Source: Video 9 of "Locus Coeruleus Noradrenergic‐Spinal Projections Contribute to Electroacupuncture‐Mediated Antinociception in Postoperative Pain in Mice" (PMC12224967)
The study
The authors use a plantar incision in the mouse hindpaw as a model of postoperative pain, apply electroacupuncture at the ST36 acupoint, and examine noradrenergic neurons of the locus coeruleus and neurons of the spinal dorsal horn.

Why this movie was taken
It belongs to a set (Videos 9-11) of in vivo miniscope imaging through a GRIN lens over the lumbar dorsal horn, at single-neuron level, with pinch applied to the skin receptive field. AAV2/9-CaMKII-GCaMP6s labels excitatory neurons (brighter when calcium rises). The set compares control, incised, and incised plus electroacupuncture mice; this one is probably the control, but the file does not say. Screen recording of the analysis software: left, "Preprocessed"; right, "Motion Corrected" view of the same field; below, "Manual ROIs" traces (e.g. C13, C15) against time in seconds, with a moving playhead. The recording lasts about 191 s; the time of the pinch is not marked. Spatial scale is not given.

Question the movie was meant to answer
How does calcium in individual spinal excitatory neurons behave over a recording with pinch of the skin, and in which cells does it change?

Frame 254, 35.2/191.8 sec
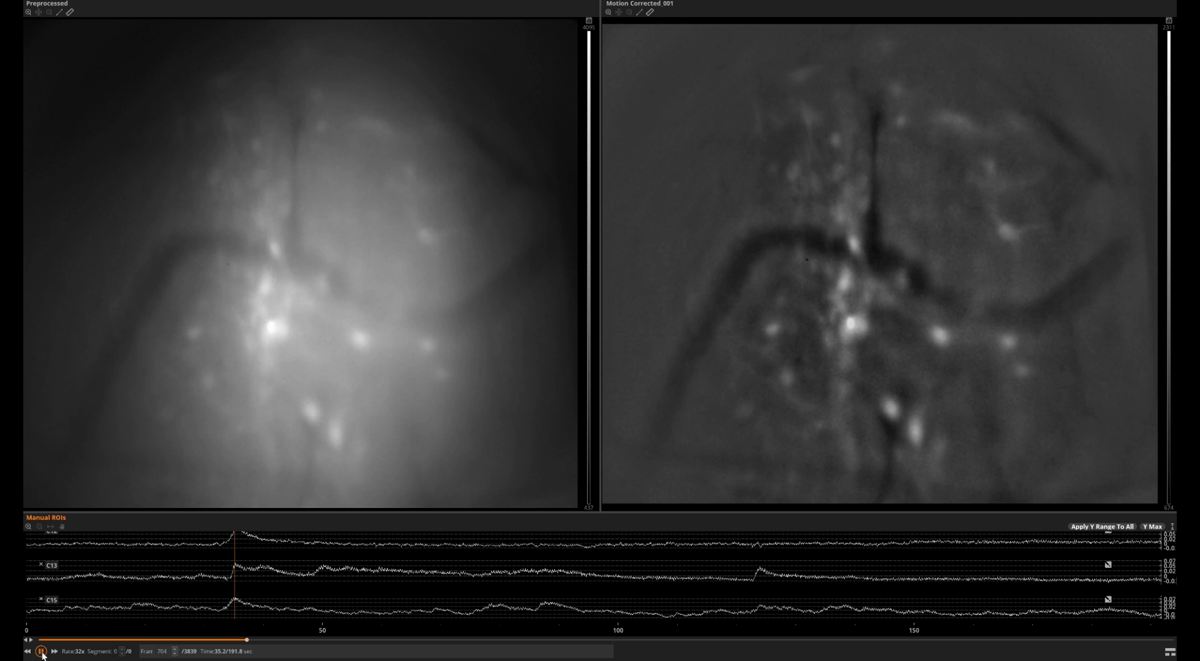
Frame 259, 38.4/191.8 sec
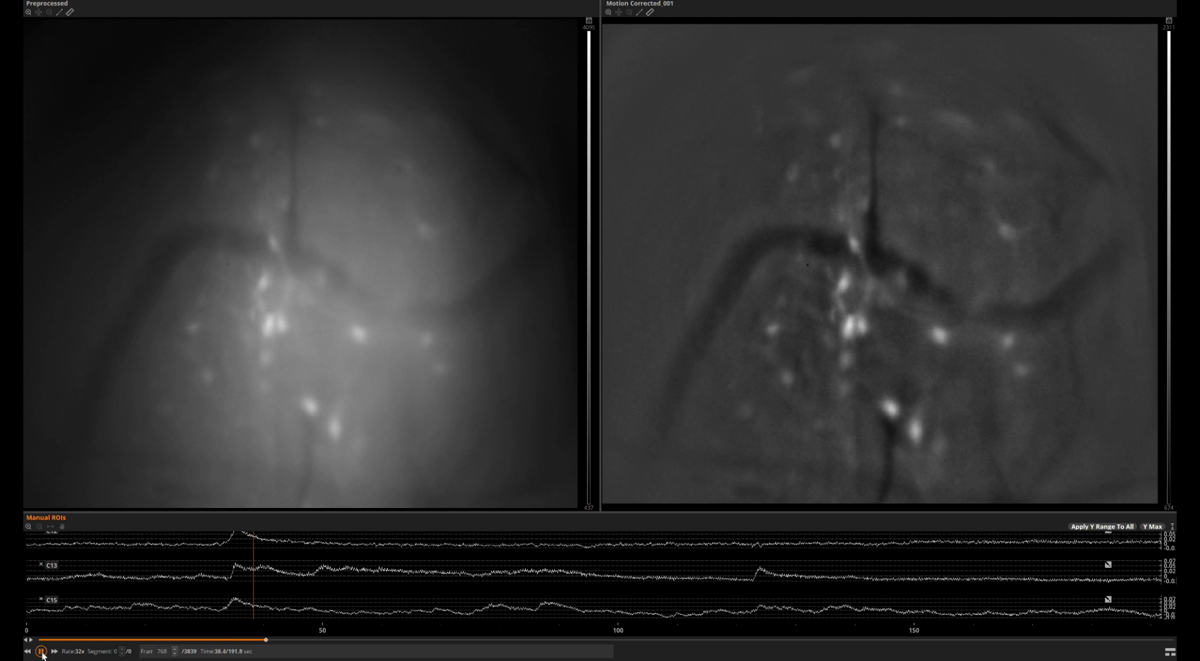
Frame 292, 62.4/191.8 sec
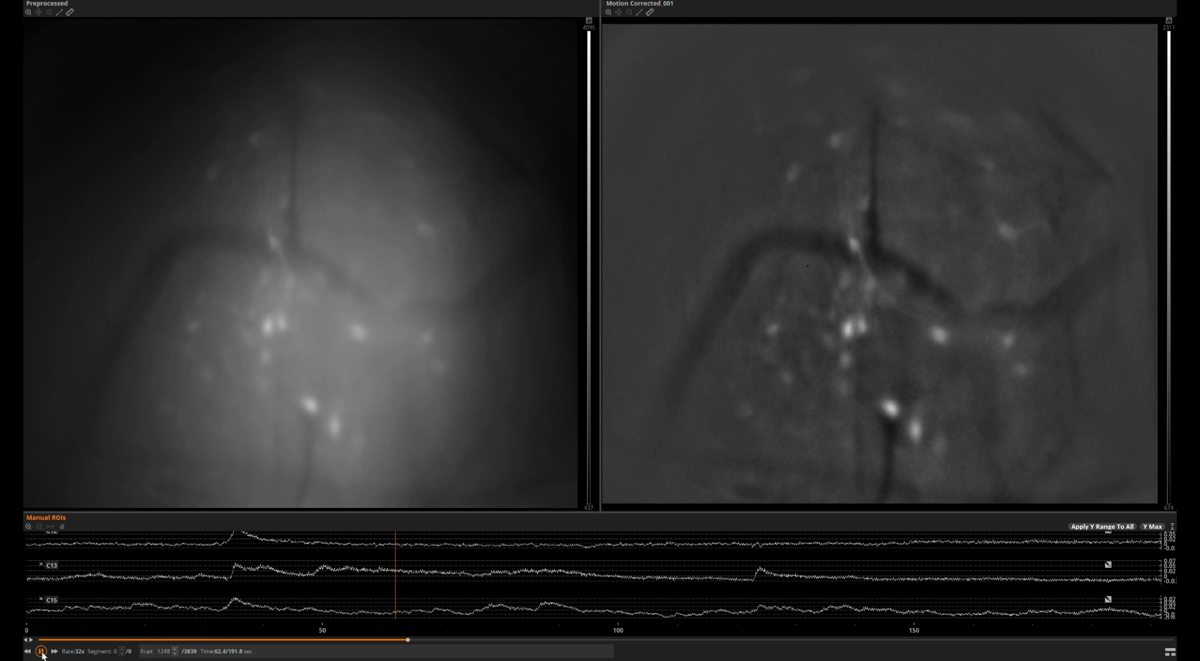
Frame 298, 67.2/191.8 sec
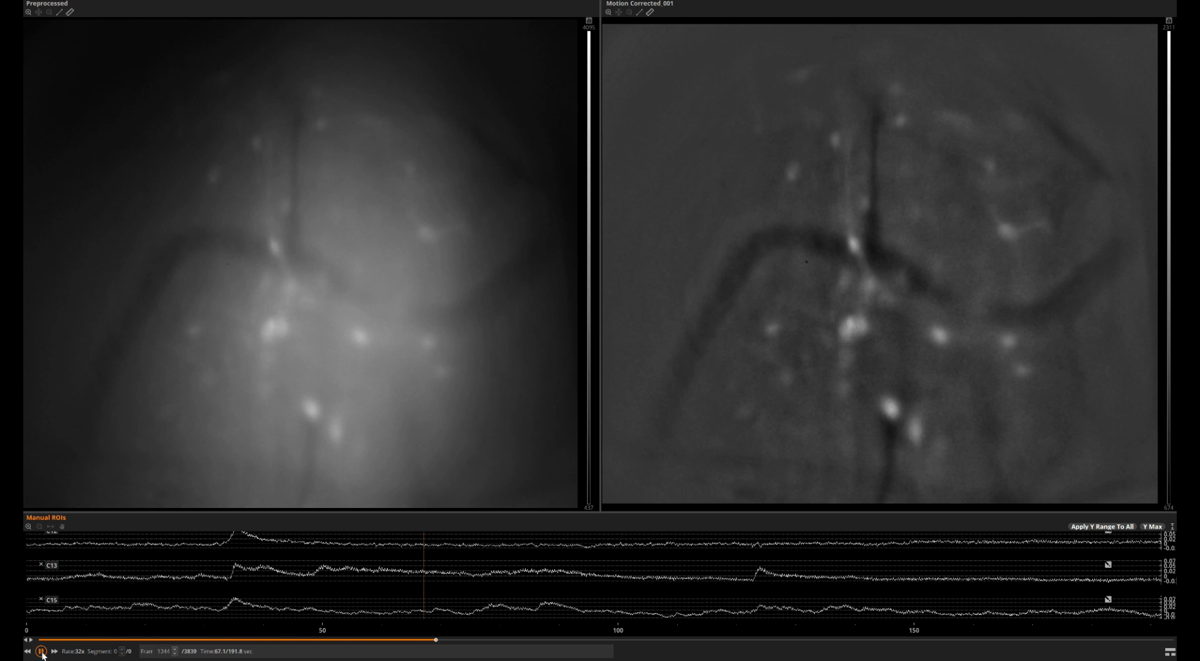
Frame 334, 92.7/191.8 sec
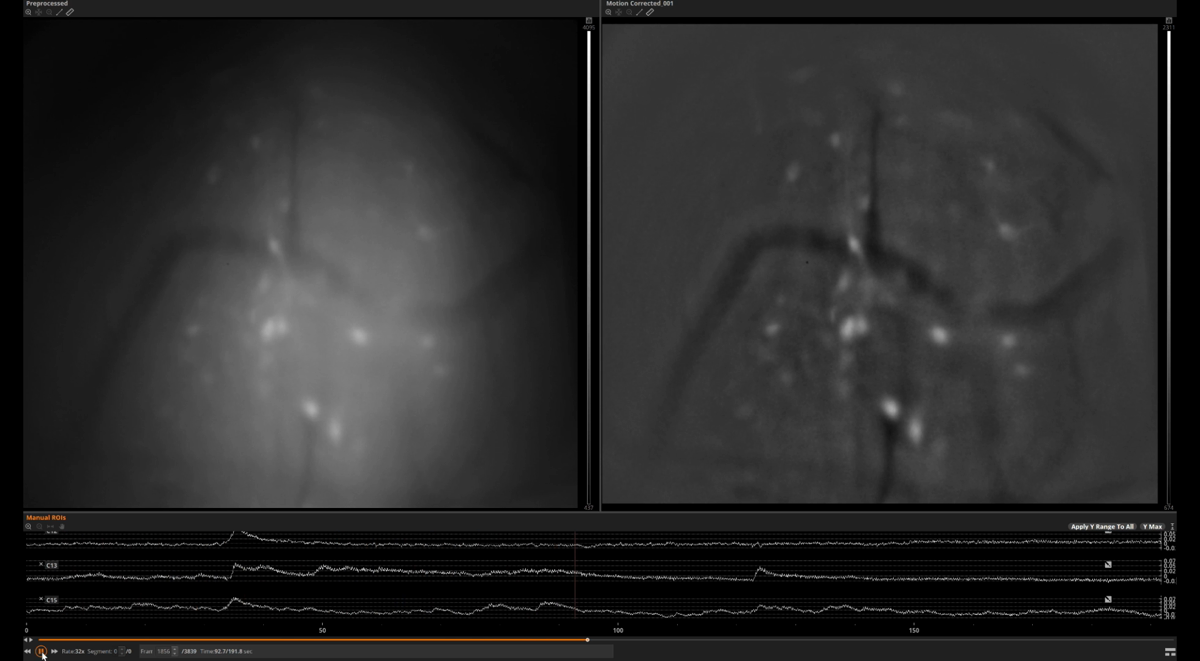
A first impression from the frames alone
C13 stays active for about a minute after the first wave but recovers quickly after the larger fourth wave. Seen: C13 jumps near 35 s, holds a plateau, rises again abruptly near 49 s, and makes another broad rise at about 84-90 s. After 124 s it loses more than half its rise in about 4 s and has no second bout, although the field glow is larger. Known: GCaMP6s decay alone cannot sustain a minute of signal, and dorsal horn circuits can produce afterdischarge. Inference: persistence is set by which input arrives or by the state of inhibition, not by total volley size. A one-time history effect, such as stronger inhibition or descending noradrenergic tone after the first noxious input, would be relevant to the study.

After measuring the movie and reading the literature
One spinal cell re-fires after certain waves
One spinal cell in an anaesthetised mouse kept re-activating for about a minute after one wave of activity but not after a brighter one; in a second recording of the same field its one long tail again followed the only wave that strongly lit the same strip of cord, though two such waves in one animal cannot rule out coincidence.

Two things first. The movies do not mark pinch time, site or side, so no cause can be tested, and the link proposed below rests on two waves in one cell.

The first reader saw a spinal neuron, C13, that stayed active for about a minute after the first wave yet recovered quickly from a brighter fourth wave. That is in the data. C13 jumps at 35 s, peaks again at 40 s, re-rises at 49-50 s, rises broadly at 78-92 s and reaches baseline by about 100-110 s; after 124 s it decays with a time constant of about 2 s and does not re-fire. A small ROI at the located cell reproduces the trace with r = 0.97 while the annulus is nearly flat through the plateau, so neuropil and vessel motion do not explain it.

Three details change its meaning. Transients recover equally fast after waves 1 and 4, so the minute consists of repeated bouts. C13 was intermittently active before wave 1, and its later bouts coincide with no wave. And field glow is a poor measure of input: wave 1 strongly lights a strip just left of the midline vein (12.6 grey levels), whereas wave 4 lights the midline and right and barely touches it (0.9).

Video 10, labelled as after incision, shows the same field. There the first wave gives C13 nothing. The second recruits the same strip (13.5), and C13 gives a large response with a second peak and a 20-25 s tail. Over both movies the 2 of 11 strong-strip waves have the two largest tails, and five of five left-of-midline outlines pick those waves.

Against this, two of the other nine waves fall within the plateau and are not a fair test; strip size and tail are not significantly rank-correlated (rho 0.54, p 0.09); and in a time-shift null neither movie is significant alone (p 0.08 and 0.09). A second candidate cell did not repeat. Spontaneous bouts remain a serious rival.

A one-time effect of the first noxious stimulus is not needed, since Video 10's tail follows its second wave; a history effect tied to the first strong strip input survives.

The paper plots pooled 10 s pinch responses and does not describe this. Nearest in print is minute-scale activity in a narrow band after capsaicin. This is a new case of a known kind; deciding it needs marked, repeated pinches at fixed sites on both paws.

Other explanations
1. Spontaneous bouts in an ongoing-active cell that happen to follow wave 1. For: bouts before wave 1; later bouts not time-locked; each movie alone fails the time-shift null; 12 of 82 ROIs are elevated for over 30% of non-wave time and 3 have a longest bout at least as long as C13's 65 s, C13 included; glutamatergic dorsal horn cells fire at varied spontaneous rates ex vivo (PMC12044035). Against: the tail recurs after the same kind of wave in Video 10, where the cell was quiet beforehand. About 0.32.

2. One-time history effect: the first noxious input raises inhibition or noradrenergic tone. For: within each movie the long tail precedes the brief response. Against: in Video 10 the first wave evokes nothing in C13 and the tail follows the second. A version limited to the first strong strip input survives, because 0 of 2 movies contain a second equally strong strip wave. About 0.12.

3. Drift in recording or anaesthetic state. Mice are under isoflurane (Figure 5K) and several cells drift. Against: the annulus is stable and C13 responds again at 124 s. About 0.05.

4. Neuropil, neighbour, vessel or display artefact. Rejected for the plateau, though it adds to the wave-locked peaks. About 0.03.

5. Slow GCaMP6s decay alone. Excluded: separate re-rises, with single-transient tau of about 2 s.

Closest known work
Nearest: PMC9440908 (passages opened), two-photon imaging of excitatory dorsal horn neurons; intradermal capsaicin raises activity that peaks within about 2 min and lasts about 5 min in a narrow mediolateral band. Same: minute-scale activity, restricted band. Differs: chemical stimulus, where lasting peripheral drive is expected. Left as new: one cell followed across separate waves and two recordings, with long re-firing after only some of them.

PMC4123881 (passages opened): pinch imaging; each neuron has its own responsiveness, spread over 2 segments. Same: response depends on cell and site. Differs: peak taken within 10 s, no persistence.

PMC7613464 (passages opened): in vivo lamina I calcium imaging, wind-up and post-discharge in deep dorsal horn neurons. Same: firing that outlasts the input. Differs: post-discharge means more than 250 ms after electrical pulses, and wind-up grows with repetition.

PMC12044035 (passages opened): varied firing of dorsal horn GCaMP6s cells; supports the spontaneous-bout rival.

PMC11723817 (keyword search only): no relevant passage. PMC8687733 (keyword search only): no match. PMC8108464 (abstract only): noradrenergic drive of astrocytes after noxious stimuli.

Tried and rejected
Vessel-edge motion (vessel r = -0.07, opposite edge 0.23) and neuropil as the source of the plateau.

Slower indicator decay after wave 1 (tau 2.3 s, against 1.6-2.6 s at wave 4).

A second cell with the same habit: (844,360) is active for about a minute in Video 9 (r = 0.67 with C13 outside waves) but in Video 10 falls back in about 13 s after the strip wave. The habit is therefore shown in 1 of 2 candidate cells.

A graded link between strip size and tail: not significant.

General persistence: of 34 wave-1 responders 6 have both early and late elevation, and the median tail is 9% of peak.

Video 11: different field, slow traces, drifting view.

Digitised trace at 2-5 s and 182-184 s picks up on-screen labels; excluded from the correlation and window means.

Limits: displayed frames are about 1.6 s apart; one field, taken as one animal; wave times stand in for unmarked pinches; C13 lies near the frame edge in Video 10.

